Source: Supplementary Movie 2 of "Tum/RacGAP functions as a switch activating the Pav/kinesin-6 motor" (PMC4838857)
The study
The authors make full-length Drosophila Pav/kinesin-6 (a kinesin motor) and its partner Tum/RacGAP in insect sf9 cells using baculovirus, purify them, and test in vitro how each protein, alone or together as the centralspindlin complex, acts on microtubules.

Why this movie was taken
It is one of a set of gliding assays comparing different motor preparations. There are no cells here. Purified Pav/kinesin-6, without Tum/RacGAP, is adsorbed onto a casein-treated glass coverslip; microtubules are then added in buffer with 1 mM ATP and 150 mM KCl. Only the microtubules are fluorescent (shown in green); the motor is not seen. The microtubules are polarity-marked: the brighter part is the minus end. Single panel, wide-field fluorescence, 32 frames. The frame interval is not stated, and there is no clock or scale bar in the frames (the matching figure has a 5 µm bar, but the movie's scale is not given).

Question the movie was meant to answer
How do microtubules behave over time on a surface coated with this motor alone; do they change position, and if so, which end leads?

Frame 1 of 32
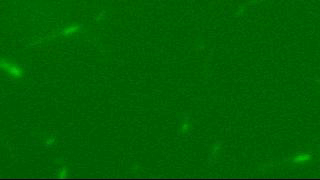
Pav, the Drosophila kinesin-6, is held on the coverslip with its motor heads free to grip microtubules from solution, while casein limits non-specific sticking of the tubulin. In cells, Pav pairs with Tum/RacGAP to form centralspindlin, which organises the antiparallel microtubules of the central spindle during cytokinesis. Here the motor is without its partner, so the assay asks what it can do alone. Each head hydrolyses ATP to step along the tubulin lattice. Known kinesin-6 motors walk toward the plus end, and because these ones are anchored, stepping should push the microtubule the other way, with its bright minus end leading, as the worm homologue does in the same kind of assay (PMC4395295). A weak or inactive motor would instead leave microtubules stuck, wobbling, or released, especially as 150 mM KCl weakens electrostatic binding.

At this moment a sparse set of microtubules lies at or near the motor-coated surface, pointing in various directions. Polarity is clearest in the upper-left filament, whose bright minus-end segment continues into a long, dim plus-end stretch; the lower-right one has a fainter tail of the same kind. A second, much fainter stretch leaves the other side of the upper-left bright segment at an angle, probably a separate dim microtubule beside it, so that filament's polarity is likely rather than certain. Several others show only a short bright segment, so their plus ends are probably too dim to resolve. One frame cannot tell gliding from passive binding, so motility is still untested.

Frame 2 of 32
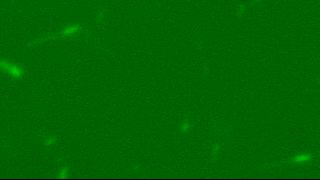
The microtubules stay held on the Pav surface without any resolvable gliding over this interval. The bright minus-end segments of the upper-left and lower-right filaments keep their positions and orientations, and the thick filament at the left edge shifts by no more than the frame-to-frame noise. In the upper-left filament the dim plus-end stretch looks slightly more bowed, which could be a loosely held tail fluctuating thermally, but its signal is too close to background to be sure.

Staying in place in 150 mM KCl fits attachment to the surface, probably through Pav heads, although non-specific sticking would look the same. The lack of displacement does not yet mean that Pav is inactive. Kinesin-6 motors are slow in other in vitro assays, so one interval of unknown length may be too short for their steps to add up to a visible shift. Which end leads, if either does, remains open.

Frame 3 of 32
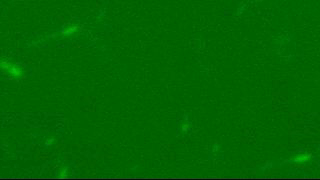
The Pav surface still holds its microtubules without resolvable gliding. The bright minus-end segments of the two best-marked filaments keep their places and angles. The slight offset in the filament with the long dim plus-end stretch is no larger than the uncertainty in locating a blurred segment, so it gives no direction of travel. That plus-end stretch now looks straighter, so the bowing I noted earlier was not a lasting bend; it was either thermal wobble of a weakly attached tail or noise.

A very faint haze in the otherwise empty region could be a microtubule drifting in solution above the coverslip, but it is too close to background to count as a landing. Retention through two intervals argues against rapid release in 150 mM KCl. It cannot separate slow ATP-driven stepping from Pav heads that bind without producing net movement, or from non-specific sticking to the glass.

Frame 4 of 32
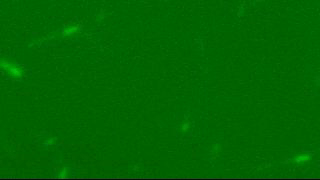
Pav keeps its grip on the microtubules, still without gliding that can be told from error. In the two best-marked filaments the bright minus-end segment sits a trace further along its axis than one frame ago, but the step is no larger than the scatter in locating a blurred segment, and the position is essentially that of frame 1. Minus-end-first movement is what anchored plus-end-directed heads should produce, so this direction is the one to watch, but nothing here yet supports it. The dimmer short filaments nearby also stay in place.

The faint filament at the upper edge appears more upright than before, as it did two frames earlier, probably because it is tethered at few points and swivels thermally, although its weak signal makes the angle uncertain. The haze in the empty region is gone, so it was not a stable landing; an unbound microtubule drifting out of focus, or just background noise, would explain it.

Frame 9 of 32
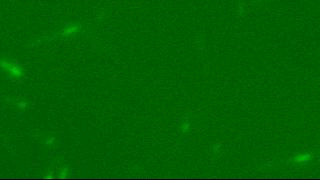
Pav holds its settled microtubules without net gliding, while others arrive from solution. The two best-marked filaments have their bright minus ends where they were five frames ago, apart from a tiny offset shared with their neighbours, as slow stage drift would give. Either Pav's heads bind without productive stepping here, or any gliding is still too slow to resolve.

A diffuse patch near the lower-right filament was present at frame 6 and gone by frame 7, as expected for an unbound microtubule passing above the focal plane. By frame 9, two microtubules have newly appeared, one below the thick filament at the left edge, with a faint tail, and one beside the short filament at the lower edge. Both were absent one frame earlier, so they probably landed by diffusion; gliding in from outside would be surprisingly fast beside such static neighbours. Whether they stay will show if the surface has captured them.

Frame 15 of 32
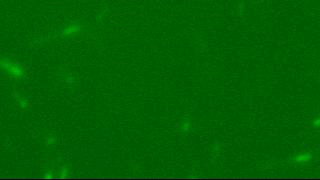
Pav's surface keeps the microtubules it has caught but still does not visibly transport them. Both microtubules that appeared by frame 9 are still present six frames later, so the surface has captured them. The one below the thick filament pivots: its bright minus-end segment stays almost fixed while the dim tail swings by roughly 30 degrees, from nearly sideways to a steeper angle toward the thick filament. This suggests it is held at one or a few points near the minus end, with the rest free to swivel thermally. In other gliding assays, swivelling about a fixed point is typical of attachment to very few motors, but a non-specific tether could do the same.

Arrivals continue. A faint microtubule is caught at the lower edge, near the middle, from frame 12, and a bright segment appears at the right edge at frame 15, probably a new landing. A diffuse patch right of the pivoting filament, present since frame 14, is probably a microtubule above the focal plane; a larger haze near the centre at frame 11 lasted a single frame, as an unbound one would. The two best-marked minus ends have not advanced, so any Pav-driven gliding remains below what can be resolved.

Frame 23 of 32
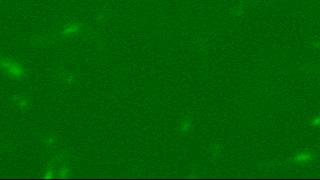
Pav keeps its microtubules captured without carrying them along. The two best-marked bright minus ends remain where they were at frame 15, and neither leads any travel. The loosely held filaments still swivel: below the thick filament, the dim tail stays steep to about frame 18 and then wavers between that posture and a shallower one, around a bright segment that hardly moves. This back-and-forth motion looks thermal, since productive stepping should push the pivot region steadily along the filament axis. The faint filament at the upper edge gains a second arm from frame 17, making a bent or V-like shape with about twice the signal, so a second microtubule has probably settled beside it, though a loose end swinging into focus would look similar.

The segment at the right edge has stayed, so it was captured; its tip reached slightly further in by about frame 19 and is back near its starting place by frame 23, which is wobble and not gliding. A faint spot above it, present from frame 20, may be another landing. The diffuse patch beside the pivoting filament has also persisted, so it is more likely a loosely tethered microtubule than the freely drifting one I suggested.

The growing evidence favours binding without effective transport by Pav alone, though very slow gliding or non-specific tethering remains possible.

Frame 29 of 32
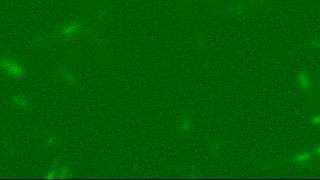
The Pav surface is still capturing microtubules late in the movie, but it does not visibly carry them along once they are bound. One landing is caught in the act: at frame 24 a broad blur appears in the empty area above the right-edge microtubule, and by frame 25 it has sharpened into a bright segment a short way off, as a microtubule dropping from solution into focus would do. It then keeps its place and angle to frame 29, so it is probably held at more than one point, unlike the filament still swivelling below the thick one. Only a very weak tail can be made out at one end. Another segment appears at frame 24 at the edge beside the lower-right filament, and it too stays.

The older right-edge microtubule shifts abruptly between frames 25 and 26, by a fraction of its own width, while its neighbours do not move. The shift is largely sideways to the visible segment, so it looks like a tethered filament swinging to a new resting place, and not like gliding along its axis; most of it is hidden beyond the edge, so this is a guess. The two best-marked minus ends have not advanced.

Fresh landings that then stay put suggest binding sites remain available, so lack of attachment does not explain the missing transport. Pav heads that grip without productive stepping fit best, although non-specific sticking or extremely slow gliding is not excluded.

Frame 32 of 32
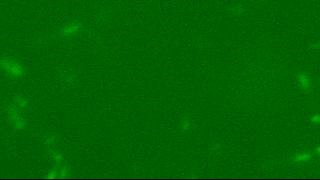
Pav ends the movie as it began, with microtubules held on its surface but not visibly transported. At frame 30 a bright segment appears just above the pair at the lower edge and stays through frame 32. It was absent at frame 29, when only the dim tail of the left member of the pair reached toward that place, so it is probably a fresh landing that came down beside a bound microtubule. At frame 32 another microtubule appears below the pivoting filament, which is still in its own place. It was absent one frame earlier, so it probably arrived from solution, and the movie ends too soon to tell whether it is captured.

The two best-marked minus ends have made no resolvable net advance across the whole recording. They and the thick filament share a small slow drift, and what remains along their own axes is less than a tenth of the blurred filament's width, so neither end leads. The simplest reading is that Pav without Tum/RacGAP binds microtubules but does not step productively enough to glide them. Non-specific sticking or very slow gliding would need a matched no-motor control and a known frame interval to exclude.

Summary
Pav's heads should couple ATP hydrolysis to plus-end-directed steps. With Pav fixed to glass, productive stepping would push each microtubule along its axis with the bright minus end leading. In this movie the surface captures microtubules without visibly transporting them. The two best-marked filaments stay at essentially the same sites from frame 1 to frame 32, apart from a small drift shared with their neighbours. More microtubules appear and stay: two on the left by frame 9, a faint one at the lower edge at frame 12, a loosely held one near the pivoting filament at frame 14, one at the right edge at frame 15, a faint one above it at frame 20, two more on the right at frame 24, and another at the lower edge at frame 30. A last one, at frame 32, comes too late to judge. One filament, caught by frame 9, swivels about its bright end, suggesting attachment at few points. Binding sites therefore seem to remain available while net transport is absent. This fits Pav gripping microtubules without productive stepping, although the motor is unseen and non-specific sticking could contribute. Times are frame numbers because the interval is unknown.

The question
Microtubules on Pav alone bind, and some swivel, but none shows sustained travel along its axis, so neither end leads. Once the shared drift is removed, the two polarity-marked filaments move along their axes by less than a tenth of a filament's blurred width over the whole movie. In the companion movie of centralspindlin, by contrast, several microtubules travel many times the length of their bright segments with the bright end in front, and one does so more modestly with Pav mixed with Tum, so gliding of that kind would have been obvious here if the recordings share a similar interval and scale. The right-edge microtubule, shown in the kymograph, appears abruptly at frame 15 and later moves, partly in one step between frames 25 and 26. Drift explains only about a quarter of this. The movement is largely sideways to the visible segment, so it looks like swinging on a tether and not gliding, but the frame edge hides its full length. The movie answers clearly that there is no obvious gliding at this time scale, but only partly whether Pav is immotile. Very slow gliding and non-specific attachment remain possible.

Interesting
First, bound microtubules are well retained in 150 mM KCl and ATP while new ones accumulate. Pav may bind tightly with slow release, or many heads may share the hold. In the companion movie of antibody-lifted Pav on a repellent surface, microtubules are also held and stay put, whereas in the repellent chamber with centralspindlin but no antibody they mostly drift past. That favours the motor as the anchor, but the surface is different from this one. I am moderately sure of the retention, less of the cause. Measure dwell times with and without motor on casein-treated glass, and across salt, ATP and ADP.

Second, Pav's stillness alone is not what its relatives do. Worm ZEN-4 without its partner glides microtubules, and adding the partner CYK-4 slows it (PMC4395295); truncated human MKLP1 also glides them slowly without its partner (PMC9581516). Full-length Pav may be held inactive until Tum binds, or may have lost activity in this preparation. This movie cannot tell these apart. Compare full-length and tail-deleted Pav, with ATPase rates, with and without Tum.

Third, the swivelling filament pivots near its bright minus-end segment. A plus-end-directed motor would tend to end up holding the plus end, so this pivot suggests a static tether. This is one filament with a dim tail, so confidence is low. Map pivot positions on many filaments at low motor density.

Fourth, several late arrivals settle near filaments already bound, at the left, lower and right edges. Pav might be patchy on the glass, or might bridge microtubules. Reports differ on this: Pav and ZEN-4 have been seen to bundle microtubules in vitro (PMC9581516), but ZEN-4 is said to need CYK-4 to do so efficiently (PMC4395295). With so few events, chance is quite possible. Image labelled Pav and compare landing positions with random placement.

